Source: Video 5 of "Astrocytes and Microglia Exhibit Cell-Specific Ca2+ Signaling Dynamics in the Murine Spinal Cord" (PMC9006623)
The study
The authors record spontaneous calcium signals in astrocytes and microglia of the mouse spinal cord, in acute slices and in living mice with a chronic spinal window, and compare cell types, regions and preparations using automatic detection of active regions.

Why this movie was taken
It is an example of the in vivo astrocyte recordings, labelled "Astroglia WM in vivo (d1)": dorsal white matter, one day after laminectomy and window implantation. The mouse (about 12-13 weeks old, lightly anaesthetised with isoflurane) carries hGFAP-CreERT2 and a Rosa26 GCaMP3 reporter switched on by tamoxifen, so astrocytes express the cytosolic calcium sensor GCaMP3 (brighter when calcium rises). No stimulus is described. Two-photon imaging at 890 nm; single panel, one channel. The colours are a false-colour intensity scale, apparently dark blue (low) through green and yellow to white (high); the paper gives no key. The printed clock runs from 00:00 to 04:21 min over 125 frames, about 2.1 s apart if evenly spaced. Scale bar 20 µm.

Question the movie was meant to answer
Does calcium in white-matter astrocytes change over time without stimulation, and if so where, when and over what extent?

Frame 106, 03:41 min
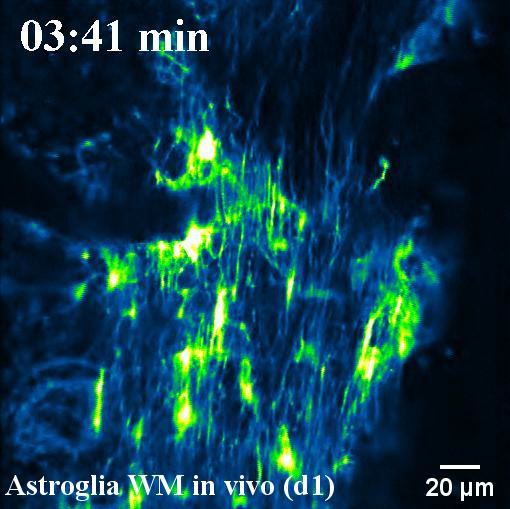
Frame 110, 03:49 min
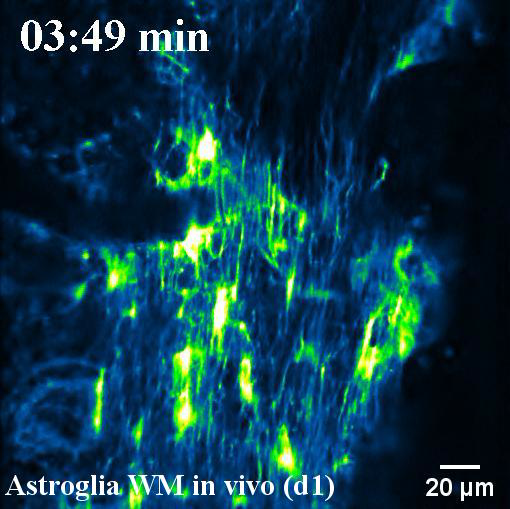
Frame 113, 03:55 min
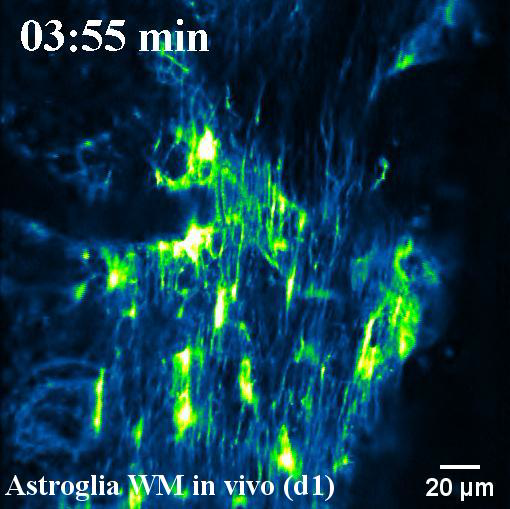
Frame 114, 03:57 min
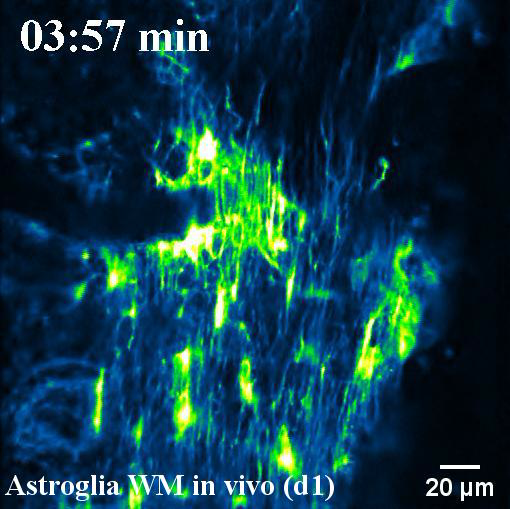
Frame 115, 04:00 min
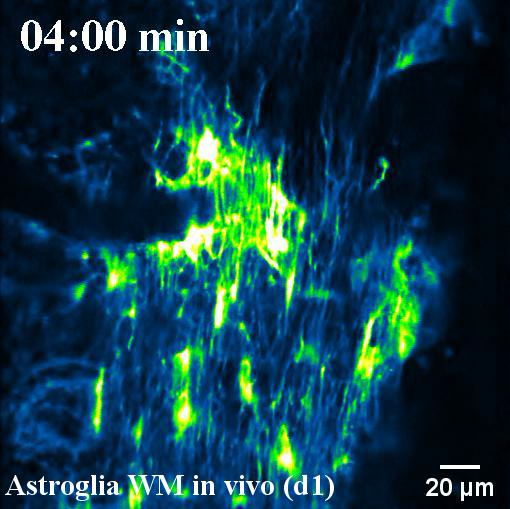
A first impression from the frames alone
Three regional calcium rises start about 18-20 s apart after more than three minutes without one. Seen: regional onsets at about 03:37-03:41, 03:57 and 04:16, with near-maximal extent at about 03:41-03:43, 04:00-04:02 and 04:18. Before that, only single processes or small groups were active. Inference: near-regular spacing after a switch into regional activity suggests a slow pacemaker, a slow rhythmic input (noradrenaline, breathing-independent arousal, vascular), or a refractory time set by IP3-receptor recovery and store refilling. Two intervals cannot prove rhythm, and the movie ends during the third event.

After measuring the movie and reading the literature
Three neighbouring astrocyte flares, but no proven rhythm
Near the end of one four-minute recording of an anaesthetised mouse's spinal cord, three large calcium flares appear 17 and about 19 seconds apart, but they light different, only partly overlapping groups of astrocytes, and two such intervals are within what chance would often give.

The claim of a rhythm needs many intervals per group and a record of physiology. Neither exists here, and the checks that can be run do not support it.

The observation itself is real. After more than three minutes with only small events, three large calcium rises peak at 03:43, 04:00 and 04:18, 17 and 19 s apart. The same three onsets appear in 4 of 4 threshold settings. They are not movement or a gain change: tissue shifts by at most 0.4 px, and 56,002 pixels outside the active zones stay flat.

The three events use different cells. The first lights rod-shaped cells below the vessel edge and the edge soma; the second the bridge, ring soma and far-side processes; the third a column from the far-side group to the bottom soma. The first shares 6-7% of its area with either later event, the second 40% with the third; 166 of 21,004 pixels take part in all three. So only one interval, about 19 s, is measured in the same cells. A recovery time could set it, and about 20 s is reported for cultured astrocytes, but it cannot set the interval between groups that hardly overlap.

Two similar intervals are weak evidence. Memoryless events at this rate match as well in 16% of trials, or 28-44% with a recovery time; if the true mean interval were 30 frames, only 5-6%. Smaller earlier events add no significant period. The run is absent in 2 of 2 other in vivo astrocyte movies.

I also tested my own alternative, that growing excitability or relay links the events. It largely failed. Slow brightening was common in second-event tiles (23 of 39) but not in the first (4 of 17) or third (12 of 56), compared with 145 of 373 tiles with no event; being so widespread, it may be optical. Tiles near the previous event rose earlier in the second event (rho -0.48) but later in the third (rho +0.31). What is left is three multicell events whose late clustering is unexplained: it has a chance probability of 0.006 if events are independent, but the window was chosen afterwards. A common input remains possible at low probability.

The source paper shows the 04:00 frame and traces with late peaks, and reports concerted astrocyte waves beyond single cells, with most regions firing once. Supplementary Figures 1, 3 and 4 contain no event timing. Large coordinated spinal astrocyte events are known in grey matter after strong pinch. This is an ordinary kind of event in one movie; cause and mechanism are untested.

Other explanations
(1) Pacemaker or rhythmic common drive (noradrenaline, arousal, vascular): 12%. For: two similar intervals; E3 rises over about 240 um within one to two frames, and its earliest parts lie away from E2, as a common input would allow. Against: non-event pixels stay flat, E1 shares almost no pixels with the others, no repeat in 2 movies, regularity within chance.
(2) Recovery time in the shared E2/E3 cells sets that interval: 15% as main cause. For: same pixels refire after 18.9 s, and a cultured-astrocyte study gives about 20 s. Against: n = 1 interval, a bump at frame 120, and it cannot set the E1-E2 interval between different cells.
(3) Relay from group to group: 10% for the whole sequence. For: E1-to-E2 gradient. Against: E2-to-E3 gradient has the opposite sign, and plane fits to rise times explain only 8-31% of variance.
(4) Motion, focus or gain artefact making the events: under 3%. Against: shifts at most 0.4 px, flat outside pixels. The slow brightness drift, by contrast, may well be optical.
(5) Laser-induced rising activity: possible contributor, untested. For: activity grows with time; power was 8-60 mW. Against: d2's only large event is early, d7 almost silent.

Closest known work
Nearest: PMC9006623 (opened in passages and figures; source): same recording, plots ROA traces and reports concerted multicell astrocyte waves. Left as new: only the three-event timing and the small footprint overlap, in one movie.
PMC4853475 (opened in passages, Sekiguchi 2016): dorsal horn astrocytes show large coordinated events after strong pinch in awake mice; unstimulated activity is infrequent and unsynchronised, anaesthesia suppresses it. Differs: grey matter and stimulus; here white matter, unstimulated, anaesthetised.
PMC2917103 (opened in passages): spontaneous spikes of cultured astrocytes fit random starts after a recovery time of about 20 s. Same time scale as the one E2-E3 interval; differs: single cultured cells and model.
PMC3706728 (opened in passages): model in which random local events produce multicell waves above a threshold. Simulation only.
PMC387267 (opened in passages, Hirase 2004): anaesthetised rat cortex, loose coordination on a 10-100 s scale. Differs: cortex, dye.
PMC3468146 (opened in passages): resting astrocyte oscillations in anaesthetised mouse spinal cord; no network-event timing in those passages.
PMC5519671 (search result only, not opened): synchronised recurrent astrocyte activity in vivo coupled to slow-wave activity.

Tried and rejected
Pacemaker in one domain: rejected by footprints. Hidden period of about 8.6 frames, or 17 frames between the early small events (38, 55, 72): tempting, but P = 0.09-0.19 for phase and 0.075-0.60 for CV, depending on threshold. Whole-field modulation at the events: rejected. Relay through all three: fits E1-to-E2, opposite sign for E2-to-E3. Baseline rise as a precursor: no more common in E1 and E3 tiles than in tiles with no event, so my first draft's 'rising excitability' is dropped. Single travelling front: not resolved. Vessel diameter: dark-row count is confounded by brightening and was not used. A search on laser-induced activity found no direct test in spinal white matter. A first false-colour inversion fitted poorly at the upper end (95th-percentile residual 29); footprints, areas and timing use smoothed summed RGB instead.

